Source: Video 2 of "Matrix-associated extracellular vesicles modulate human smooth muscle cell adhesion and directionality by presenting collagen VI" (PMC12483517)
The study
The authors use cultured primary human aortic vascular smooth muscle cells to ask how extracellular matrix affects secretion of small extracellular vesicles, what part the actin cytoskeleton plays, and what the vesicles do to cell adhesion and movement.

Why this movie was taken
It is part of the live imaging of the actin cytoskeleton and of the compartments that carry vesicle cargo. Cells were co-transfected with CD63-GFP (green; marks CD63-positive endosomes/multivesicular bodies) and F-tractin-RFP (red; marks F-actin) and filmed about 24 h later by spinning-disk confocal microscopy in a single plane. No inhibitor is mentioned. Single two-colour panel, no printed clock. The frame interval is uncertain: the general methods give one image per minute for 20 min, which does not clearly fit the number of frames in the file. Scale bar 5 µm according to the video caption (the related still figure says 10 µm).

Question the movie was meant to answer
How do CD63-positive compartments behave over time inside the living cell, and what is their spatial relation, if any, to F-actin?

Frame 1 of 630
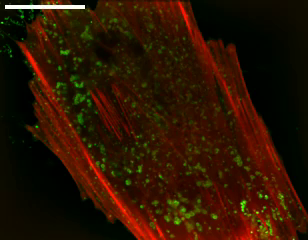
This vascular smooth muscle cell is well spread and under tension, with its endosomal system filled with CD63 compartments. F-tractin marks thick stress fibres along both flanks, parallel to the long axis; in such cells these are actomyosin bundles that pull on the matrix through adhesions, and the pointed tips along the margins are probably anchoring sites. Shorter parallel bundles cross the interior.

CD63 is a tetraspanin of late endosomes, lysosomes and multivesicular bodies. Motors carry these organelles mainly along microtubules, unlabelled here, while actin can tether them, propel them or bar their way to the membrane. Some multivesicular bodies fuse with the plasma membrane and release their internal vesicles as exosomes; others deliver their contents to lysosomes.

Here CD63 marks small puncta throughout the cytoplasm and larger bodies, some ring-like as if the label sits on the limiting membrane, gathered in clusters beside the inner bundles and toward the lower end. Most lie between the heavy fibres, though some puncta overlap them, which in one plane does not prove contact. CD63 specks beyond the upper left edge could be vesicles left on the matrix or part of a neighbouring cell. The movie can now test whether these compartments move, pause or change where they meet F-actin.

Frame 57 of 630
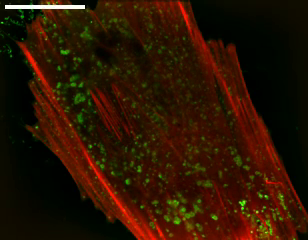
The cell has begun assembling a new actin structure while its stress fibres hold still. By about a third of the way through this interval, F-tractin brightens as a spot just beside the top of the CD63 column at the right-hand bundles, at a place where a faint CD63 punctum already sat. The spot lengthens into a streak along the bundles, away from the column, and the punctum shifts with it at or just ahead of its leading end. The streak then bends inward across the grain of the stress fibres and ends in a hook among other small CD63 bodies. Growth this fast, off the contractile axis, suggests local polymerisation rather than stress-fibre rearrangement. An actin tail pushing a CD63-positive vesicle is the likeliest reading, although the punctum is lost against the bright actin once the streak turns inward; a filopodium-like protrusion on the cell surface is an alternative.

Most large CD63 compartments only jostle in place, as if tethered or crowded. The bright cluster nearby reshapes from a column into a compact clump, and clusters beside the inner bundles shift shape, while many small puncta change position, consistent with ongoing transport.

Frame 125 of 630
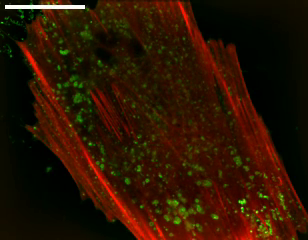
The new actin structure now behaves like a moving comet tail. Its leading end turns sharply at the hook and curls through a small loop among CD63 puncta. It then heads back toward the right-hand stress fibres, leaving only a short streak beside them by the end. The older stretch across the bundles fades soon after the turn, while F-tractin stays bright near the front. Assembly at one end with disassembly behind fits a tail pushing cargo, and makes the filopodium I suggested less likely, since that would normally stay rooted at its base. In other cells, similar actin comets propel membrane vesicles through nucleation factors such as N-WASP and JMY [PMC2921345, PMC6314544]; the nucleator here is a guess. The CD63 puncta around the loop stay behind as the front leaves. The punctum that led the streak at its birth cannot be followed through them, so the cargo is unresolved in this stretch.

The stress fibres and most large CD63 compartments stay put, so this turnover is local. A faint CD63-positive speck flickers in and out near one spot outside the left margin over the second half of the interval and is brightest at the end; it could be material hovering above the matrix, and I saw no release.

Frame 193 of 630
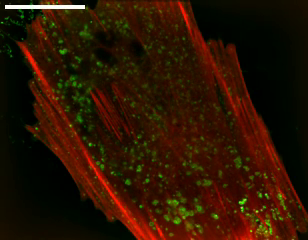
The actin comet stays alive and keeps steering, turning over its whole length as it goes. From the short streak beside the right-hand stress fibres, F-tractin first extends away from the CD63-rich lower end and bends inward. It then shortens to a bright spot, doubles back and runs down along the fibres, finishing as a short streak against the column of CD63 bodies near the margin. Its earlier path fades each time, so filaments are probably being built at the front and dismantled behind. The last leg follows the grain of the bundles, perhaps because they channel it, though a single plane cannot show contact. CD63 bodies crowd its route without one clearly travelling at its tip, so in this stretch a small CD63-positive cargo hidden by the bright actin and a CD63-negative vesicle are both possible.

Stress fibres hold, and most large CD63 compartments remain local, although the clusters beside the inner bundles loosen and rearrange. The speck outside the left margin keeps flickering near the same spot through about the first half of the interval and is then gone, which fits loosely held or hovering material better than a vesicle fixed on the matrix.

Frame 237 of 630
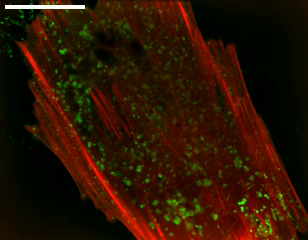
The actin comet keeps its heading for once, growing past the column of CD63 bodies and on toward the lower right margin, roughly along the grain of the stress fibres. F-tractin extends at the leading end into a thin, slightly kinked streak, while its rear still lies beside the column. The streak lengthens, then dims over the second half as its tip creeps on. Removal of old filaments probably lags behind assembly at first, then the tail thins as assembly weakens, although tilting out of the single focal plane would also dim it.

The CD63 column stays behind as the tip passes, so those bodies are not its cargo; they may simply be neighbours. I see no CD63 body clearly riding the front, so a CD63-negative vesicle remains possible.

Elsewhere, stress fibres hold and large CD63 bodies mostly jostle in place, with modest rearrangement in the clusters beside the inner bundles. This suggests the comet's growth does not depend on wider cytoskeletal remodelling.

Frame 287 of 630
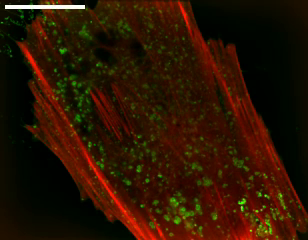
The actin comet stalls near the lower right margin of the cell instead of ending. F-tractin thins to a faint line as its front creeps a little farther, and by about frame 257 only a small spot is left just inside the margin. A small CD63 punctum sits at that spot and does not move, and in the last views F-tractin brightens on it again. Tail filaments have probably disassembled faster than new ones formed, while the surface at the front kept some ability to nucleate actin. This is also the first stretch since the comet's birth in which a CD63 body can be separated at its front, although it could be a neighbour the comet ran into.

Elsewhere the flank stress fibres and inner bundles keep their shape, and CD63 compartments rearrange over short distances. The chain beside the inner bundles loosens while the compact clump at its lower end stays in place, and a body near the right-hand fibres comes to look like a small group. This fits weakly confined organelles with brief motor-driven steps.

A small CD63 punctum overlying the brightest left-hand fibre holds its position throughout. It may be tethered to actin, but CD63 on the cell surface or a vesicle trapped beneath the cell would look the same in one plane. I see no fusion or release.

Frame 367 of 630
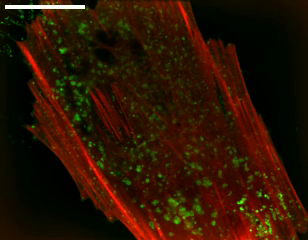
The stalled actin comet restarts, turns round and drives a CD63 body back into the cell. Early in this interval F-tractin flares behind the small CD63 punctum near the lower right margin and lengthens into a streak, and the punctum moves inward ahead of it for about 0.9 µm (taking the bar as 5 µm). As the actin fades, at around frame 320, the punctum slows, and by frame 335 it has stopped with no actin around it and stays there. Motion that starts with the actin, leads it and ends when it fades fits propulsion by a comet tail, and makes this CD63-positive vesicle the likely cargo. One plane without inhibitors cannot prove the force.

Most CD63 bodies move without such a burst. Between the left stress fibres and the inner bundles they shift past one another while the group stays in its corridor, perhaps confined by the heavy bundles. A small, bright CD63 punctum appears there early on and then stays almost still, either captured among its neighbours or risen into the focal plane. Apparent F-tractin at the edge of one larger body there is no stronger than video compression alone could produce.

The flank stress fibres and inner bundles hold, the bright clump near the right margin pivots and reshapes without dispersing, and I see no clear fusion or release.

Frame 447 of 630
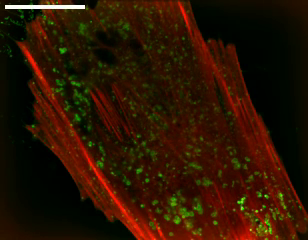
The cell holds its steady state: endosomes rearrange locally inside an actin scaffold that barely changes. F-tractin shows the flank stress fibres and the inner bundles keeping their outline and spacing, and no new comet forms, which further supports the earlier one being an occasional event.

CD63 bodies in the left corridor regroup, with the upper ones drawing into tighter groups. Below the inner bundles, larger bodies change outline but hardly move. Near the right-hand fibres, a loose group now resolves into a rounder body with a separate neighbour; that could be clustering, turning or a shift through the focal plane, and does not establish fusion or fission.

Many faint CD63 puncta over the left flank bundles largely keep their places, extending what I noted for a single punctum. Tethering to actin is possible, but CD63 at the plasma membrane or vesicles trapped under the cell would also stay still. The F-tractin patch on the corridor body does not stand out as a lasting coat, so its link to that endosome remains weak.

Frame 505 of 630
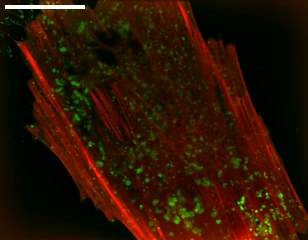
One CD63 compartment sheds part of itself while the rest keep reshuffling inside a fixed contractile scaffold. A bright, three-lobed CD63 body near the upper left flank loses its lower lobe midway through the interval. The lobe extends downward, moves off as a fainter body and blurs away, leaving a two-lobed remnant that then stays steady. A neighbour that had been touching probably departed, or a tubule was pulled off; the fading fits movement out of the focal plane, and with no sudden flash or spreading signal it gives no support for release.

In the corridor between the left stress fibres and the inner bundles, the tighter groups I described last time loosen gradually, and by the end the CD63 mass beside the inner bundles resolves into smaller separate bodies that still stay in the corridor. This reversal suggests the bodies had been touching or overlapping rather than fusing, with weak tethering and brief motor-driven steps probably moving them apart and together. Near the right-hand fibres, the rounder body again looks like a loose group, which likewise weakens any reading of fusion there.

F-tractin shows no new comet, and the flank fibres and inner bundles hold. Many faint puncta over the left bundles keep their places, while the corridor bodies shift more.

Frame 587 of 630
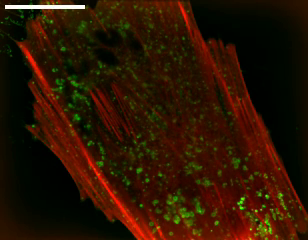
The cell stays in its steady state, with CD63 compartments exchanging neighbours over short distances while the actin scaffold holds. The clearest change is just inside the left stress fibre, below the inner bundles. A compact, bright CD63 body there is joined partway through by fainter label on its upper side, and by the end only a dimmer, irregular group remains. A neighbour probably moved in as the original body shifted or sank out of the plane; gradual dimming without a sudden burst or spreading signal gives no support for exosome release.

Just above it, the curved chain of CD63 bodies along the same fibre keeps its arc, so mobile and held compartments lie side by side. In the upper corridor, the separate bodies draw back into a more continuous group, again favouring reversible crowding over fusion.

F-tractin shows no new comet or lasting endosomal coat, so this shuffling goes on without visible actin assembly. Microtubule motors are the likelier drivers, though fine actin could escape detection.

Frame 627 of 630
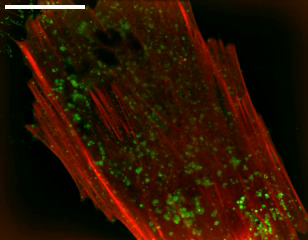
The cell starts a second, smaller burst of actin assembly, again with a CD63 body at one end. In the upper interior, toward the right flank, F-tractin brightens at about frame 597 among fine CD63 puncta. By frame 605 a bright CD63 punctum marks the side of the patch nearer the right flank, and it stays there to the end. The patch lengthens slightly behind it, and punctum and actin together drift a fraction of a micrometre toward the flank. This looks like the start of a comet tail, with the CD63 body leading as in the first comet. Actin on an endocytic site at the plasma membrane, or a chance neighbour, would look similar over so few images, and the punctum may brighten partly because it comes into focus.

Most CD63 compartments need no such visible burst to rearrange. Corridor bodies regroup slightly, the chain along the left stress fibre keeps its arc, and the group near the right-hand fibres spreads into a looser outline. The flank stress fibres and inner bundles stay fixed, and I see no clear release.

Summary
This vascular smooth muscle cell combines a long-lived contractile scaffold with a restless endosomal system. Times are frame numbers, because the interval is uncertain; each image is repeated about four times in the file, so there are roughly 167 distinct images. From frame 1 to 627, F-tractin shows the flank stress fibres and short inner bundles nearly unchanged, as expected of actomyosin bundles held under tension; only a concave stretch of the upper left margin advances slightly late on. Between the bundles, CD63 compartments jostle, cluster and separate over short distances. Microtubule motors and weak tethering probably produce this, though neither is labelled.

Against this background, actin assembled in local bursts. At frames 17–21 a streak started beside the right-hand fibres, next to a CD63 punctum. It turned through a loop by 125, doubled back to the CD63 column by 193, passed it and dimmed by 237, and stalled near the margin by 257. It flared again at 287–321, moving a CD63 punctum inward. A second burst began at about frame 597, also with a CD63 punctum at one end. I saw no clear fusion with the plasma membrane or vesicle release.

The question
The movie answers this in good part. Most CD63 compartments show confined, reversible rearrangement without visible actin assembly: the corridor group beside the inner bundles loosens and regroups across frames 193, 287, 505 and 627. Their relation to stable F-actin is chiefly one of position, with large bodies between the heavy bundles and many faint puncta overlying the left flank fibres. A few small CD63 bodies, however, associate with dynamic actin. A punctum leads the comet at its birth (frames 17–39) and again on its last leg (287–331), where it stops once the actin has faded and then stays put; another leads the late burst (605–627). Through the middle of the comet's path no CD63 body can be resolved at the tip, so one continuous cargo is likely but not shown. The large CD63 column was simply passed. A single plane without inhibitors cannot prove contact, propulsion or a barrier role for actin.

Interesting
First, the comet stalls, reverses and restarts, with a CD63 punctum at its front whenever one can be resolved. Actin tails may therefore move single CD63 vesicles inward as well as toward the margin. In other cells, N-WASP or JMY vesicles ride such tails [PMC2921345, PMC6314544]. Confidence is good for comet-like turnover, moderate for CD63 cargo; faster imaging, an Arp2/3 marker and Arp2/3 inhibition would test it.

Second, rounded areas excluding both labels in the upper interior are already present at frame 1, and they deepen and spread by 505–627. They could be swelling vacuoles or macropinosomes, lipid droplets, or a stress response to imaging; focal drift could also reveal them. Confidence in the change is moderate, in its identity low. Dextran uptake, lipid dye, z-stacks and lower light doses would separate these.

Third, the corridor bodies wander about twice as far as CD63 puncta elsewhere. The puncta over the left fibres are not unusually still: they move about as little as most others in the cell, so position over actin alone does not show tethering. The corridor may be richer in microtubules or freer of obstacles. Confidence in the difference is moderate; a microtubule label and actin or microtubule disruption would test the cause.

